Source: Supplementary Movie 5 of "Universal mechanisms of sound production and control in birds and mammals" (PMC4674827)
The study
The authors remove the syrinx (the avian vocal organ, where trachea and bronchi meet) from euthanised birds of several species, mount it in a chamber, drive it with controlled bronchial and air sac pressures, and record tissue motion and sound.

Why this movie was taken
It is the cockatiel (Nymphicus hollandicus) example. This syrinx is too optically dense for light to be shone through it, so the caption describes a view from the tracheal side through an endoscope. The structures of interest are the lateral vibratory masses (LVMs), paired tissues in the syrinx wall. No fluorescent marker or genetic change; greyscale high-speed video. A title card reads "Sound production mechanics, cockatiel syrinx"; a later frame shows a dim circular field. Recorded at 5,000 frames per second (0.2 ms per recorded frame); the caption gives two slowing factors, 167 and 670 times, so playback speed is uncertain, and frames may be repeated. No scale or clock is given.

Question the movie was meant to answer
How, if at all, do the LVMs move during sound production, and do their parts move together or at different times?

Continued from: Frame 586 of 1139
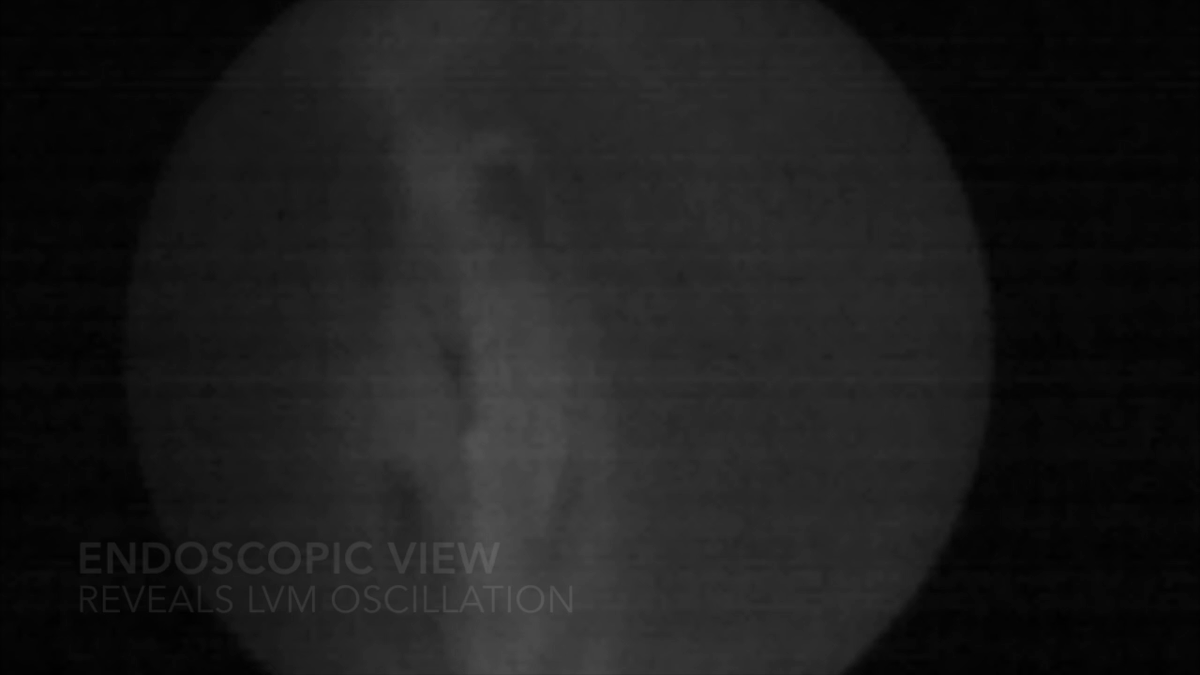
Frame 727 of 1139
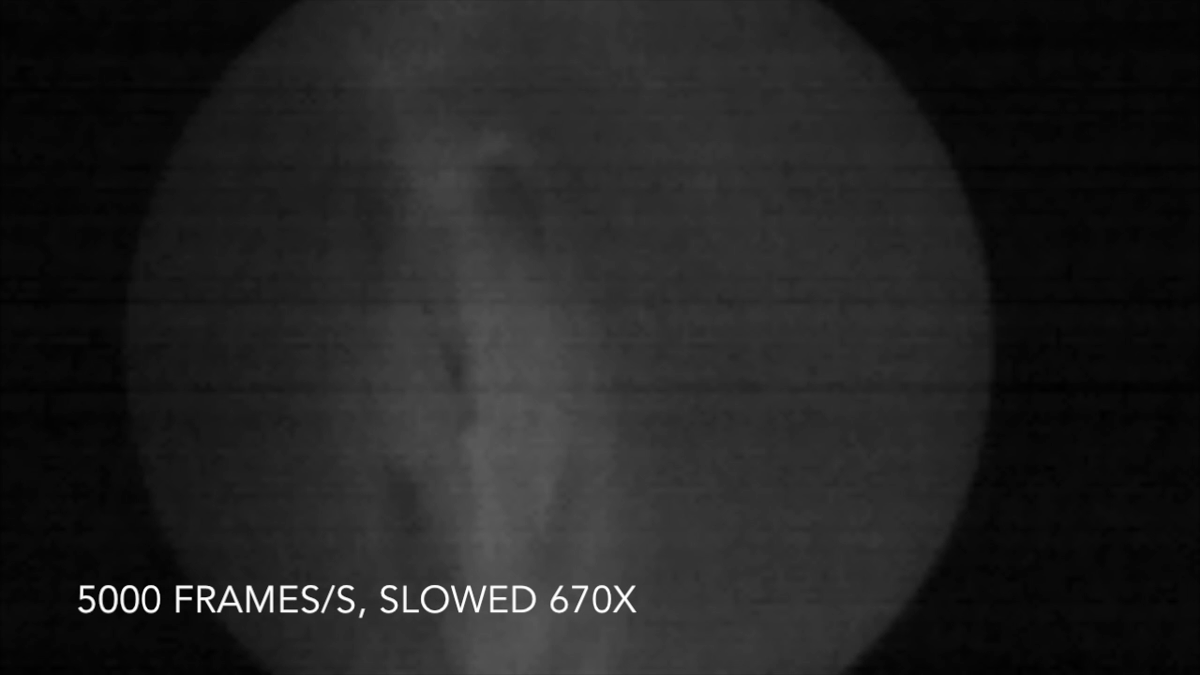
The LVMs are vibrating: the slit between their tracheal edges narrows and widens on a regular rhythm throughout this interval. The label confirms 670-fold slowing, and each recorded view is held for four movie frames, so the interval covers about 7 ms. Taken one recorded view after another, the gap darkens and fades about every 0.6 ms, near 1.68 kHz, giving roughly a dozen cycles. The paler edge of one LVM brightens and dims on the same rhythm.

This is faster than either rhythm of the outer wall, but the two views are separate recordings and may have had different pressures. Only three views cover each cycle, so the shape of the motion is coarse, and a vibration above 2.5 kHz could masquerade as this rhythm.

The motion is still small, and a faint dark gap usually remains between the edges, so they may not fully seal, or brief contact was missed. Air pressure probably parts the edges and elastic recoil returns them, without muscle. Such regular edge motion favours flow-induced vibration over a whistle, but the parts of the slit move almost together here, and no lag is clear.

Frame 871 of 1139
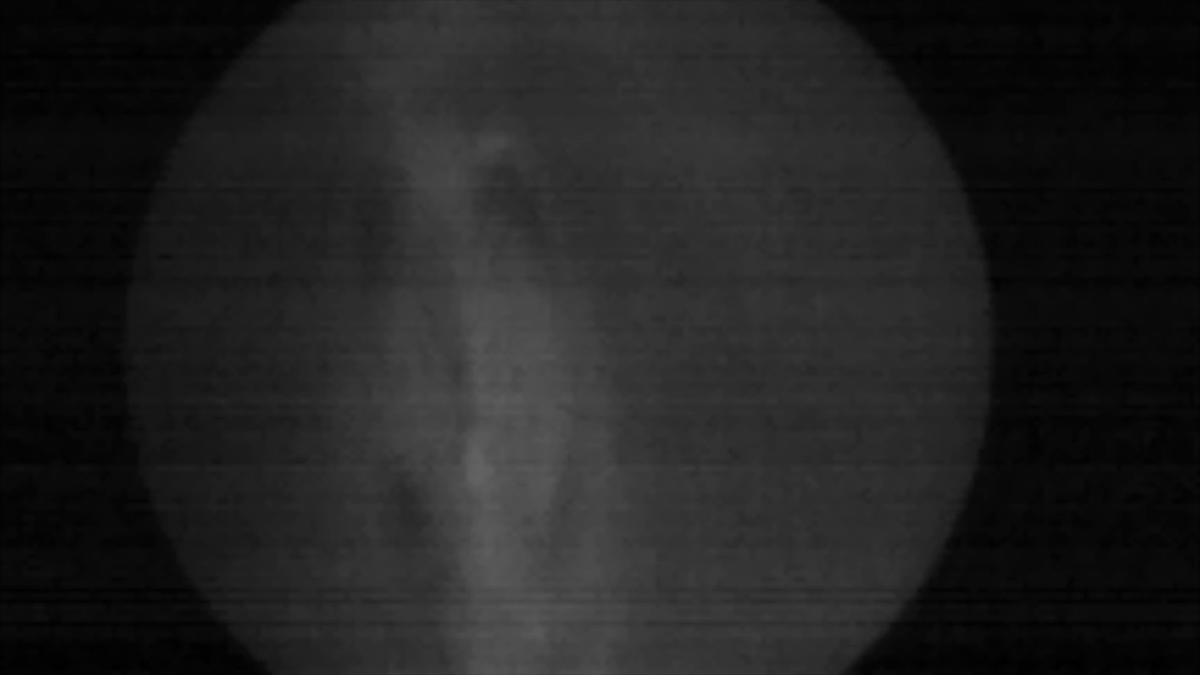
The LVMs vibrate more and more widely over this interval: the contrast between the open and narrowed slit roughly doubles while lighting stays similar. In its widest phase the upper gap is now a broad dark opening; in its narrowest it is only a thin, straight, faint line. The interval spans about 7 ms, or roughly a dozen cycles, and the rhythm slows slightly to about 1.64 kHz. The faint line at the end is one phase of this cycle, not a lasting closure.

The notch-like bulge at the slit's lower end also moves. It fades as the slit below the upper gap darkens and brightens again as the slit narrows, probably because the LVM edge rolls or tilts toward the light. This lower region now trails the upper gap by a small part of a cycle.

Growth with little change in rhythm is what a self-sustained vibration does as it builds toward its limit, so this strengthens the case for flow-induced vibration. Pressure probably pushes the edges apart, and recoil and falling gap pressure bring them back. Which of the upstream and downstream edges moves first cannot be seen.

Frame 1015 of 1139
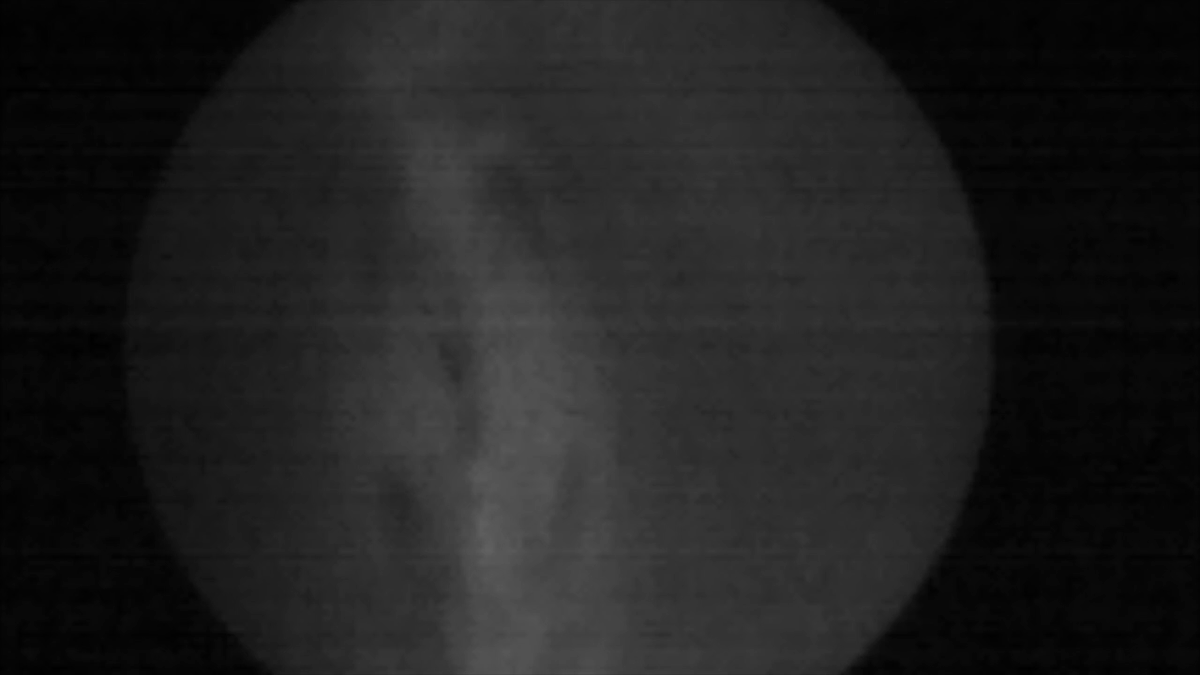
The LVMs now hold a large, steady vibration, opening and narrowing the slit about every 0.62 ms (1.61 kHz), or some 46 cycles in the 29 ms this view can hold and about twelve in this interval. It no longer grows much, so energy gained from the air probably balances what the tissue loses. A slow opening can be read from widely spaced views, but views 1.2 ms apart are almost two cycles apart and catch the oscillation at slightly shifted phases.

The slit margins on both sides move apart when the gap opens and together when it narrows. Their apparent travels differ, but shading and an oblique view could cause that, so unequal motion of the two LVMs is not established.

Parts along the slit move at different times. The upper gap opens widest first; as it starts to narrow, the stretch just below is still dark and the bright edge beneath it is at its dimmest. The slit below trails by about 0.03 ms and that edge by about 0.1 ms, a sixth of a cycle. This suggests a wave along compliant edges, though not a lag between upstream and downstream edges. If the vibration is undersampled, the order would be reversed.

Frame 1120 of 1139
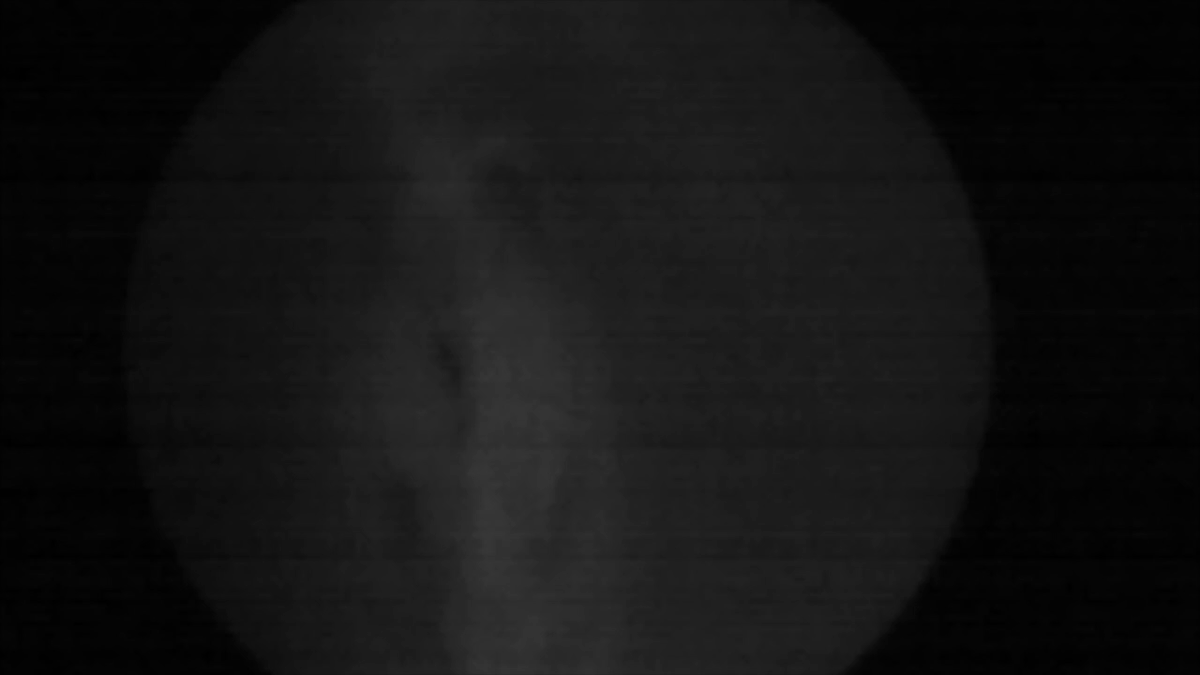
The LVMs go on narrowing and reopening the slit between their tracheal edges at a steady rate, about every 0.62 ms (1.60 kHz). Eight or so cycles fit into the roughly 5 ms shown. Three recorded views cover each cycle: the upper gap is wide and dark; then it shrinks while the slit just below stays dark; then both fade to a thin line and the bright edge below recovers. The same order recurs until the closing fade, so lighting does not explain it.

The rhythm is about one and a half times the wall's faster rhythm and three times its slower one. Since the two views are separate recordings, that ratio may be coincidence.

The repeated order makes a lag along the slit convincing, like a wave travelling along the edges, provided the motion is not faster than the camera can follow. Motion between upstream and downstream edges cannot be resolved.

Airflow pushing the edges apart and recoil returning them remains the likely driver. This favours flow-induced vibration over a whistle, but a faint line remains at the narrowest phase, so it does not show that the edges seal fully.

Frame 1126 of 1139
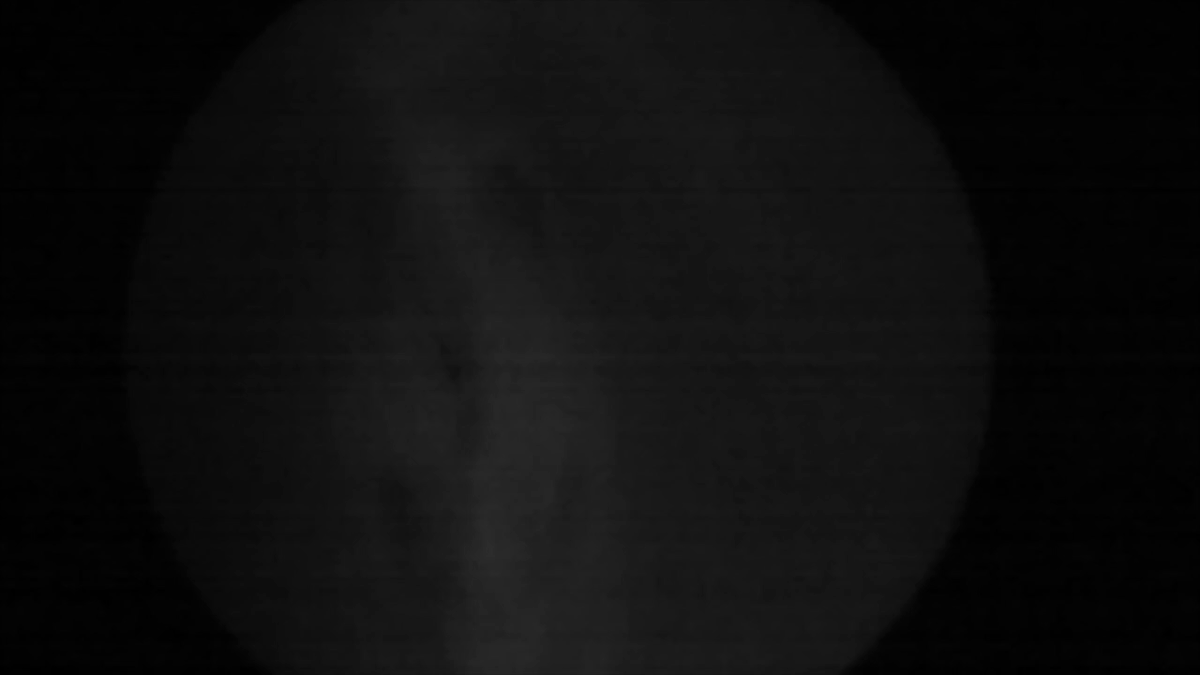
The LVMs begin to draw together along the upper slit while the slit just below stays open. The upper gap keeps its shape at first, then within one step shrinks to a shorter, fainter mark, as the lower stretch becomes relatively more distinct. The closing fade dims everything but should not redistribute the opening this way, so this supports a lag along the slit, probably a wave in compliant tissue as recoil overtakes the pressure holding the edges apart.

The hold followed by a sudden change fits each recorded frame being shown about four times, so the step probably took about 0.2 ms. The nearby recess and pale ridge change shading in the same step, so my earlier view that motion was confined to the edges was too narrow: the surrounding tissue probably moves too.

Flow-induced vibration remains favoured, but this view shows neither full sealing nor the upstream edges. The darkening is editing, not vibration stopping.

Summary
The cockatiel syrinx turns airflow into sound. With no nerve drive in this excised organ, imposed pressure probably pushes compliant tissue apart and elastic recoil returns it. In the transilluminated external view, the wall membranes first show only a very faint tremor (frames 133-154). From about frame 170 to 205, roughly 7 ms, this grows into strong bending near 1.25 kHz with both sides acting together. The rhythm then falls to about 1.08 kHz, and successive cycles come to differ, so by frame 295 the full pattern repeats only every 1.85 ms (540 Hz). It continues until the cut at about frame 457. The LVMs cannot be seen there.

From frame 565, the endoscope looks from the tracheal side onto two pale bands, probably the LVMs' tracheal edges, separated by a narrow slit. Over frames 565-1126, about 28 ms, the slit narrows and reopens about every 0.6 ms. The vibration grows about threefold between frames 593 and roughly 900, then stays steady, while its rate falls from about 1.68 to 1.60 kHz. Onset is shown for the wall but not for the LVMs, and the fades are editing, so the end of vibration is not shown. Only three views cover each LVM cycle, so motion above 2.5 kHz could be misread as these rates.

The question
The LVMs do appear to move during flow: their tracheal edges narrow and widen the slit in a regular, sustained oscillation of more than 40 cycles. This favours flow-induced vibration over a whistle, although without sound or pressure traces it does not prove that the motion makes the sound.

Their parts do not move exactly together. Once the vibration is large, the slit below the upper gap trails it by about 0.03 ms and the bright edge beneath by about 0.1 ms, a sixth of a cycle, and this repeats cycle after cycle. The order would reverse if the motion were undersampled, and brightness is only a stand-in for displacement. A lag between upstream and downstream edges, which in models of human vocal folds lets air feed net energy to the tissue (PMC5304452), and full closure remain unresolved.

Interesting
1. The wall changes from cycles that are alike to alternating unequal ones (frames 215-457). One side then narrows twice for each deep bend of the other. This looks like period doubling, perhaps from unequal tension or mounting; in vocal folds, left-right asymmetry can desynchronise the two sides (PMC11966152). I am fairly confident of the alternation, but not of its cause. Varying tension on each side, with synchronised sound, would test it.

2. In both views the vibration grows while its rate drops a little (frames 170-295 and 593-900). Larger swings might lengthen each cycle, or the driving pressure may have changed. My confidence is high for the drop, low for the cause. Stepping pressure while recording motion and sound would separate these.

3. The lag along the slit is almost absent while the vibration is small (before frame 727) and grows to a sixth of a cycle when it is large. This could be a wave forming in a soft edge. My confidence is moderate, since changing light on a tilting edge could mimic part of it. Brighter imaging at 20,000 frames per second or more, of marked tissue in a hemisected syrinx, would test it and also settle the true rate.

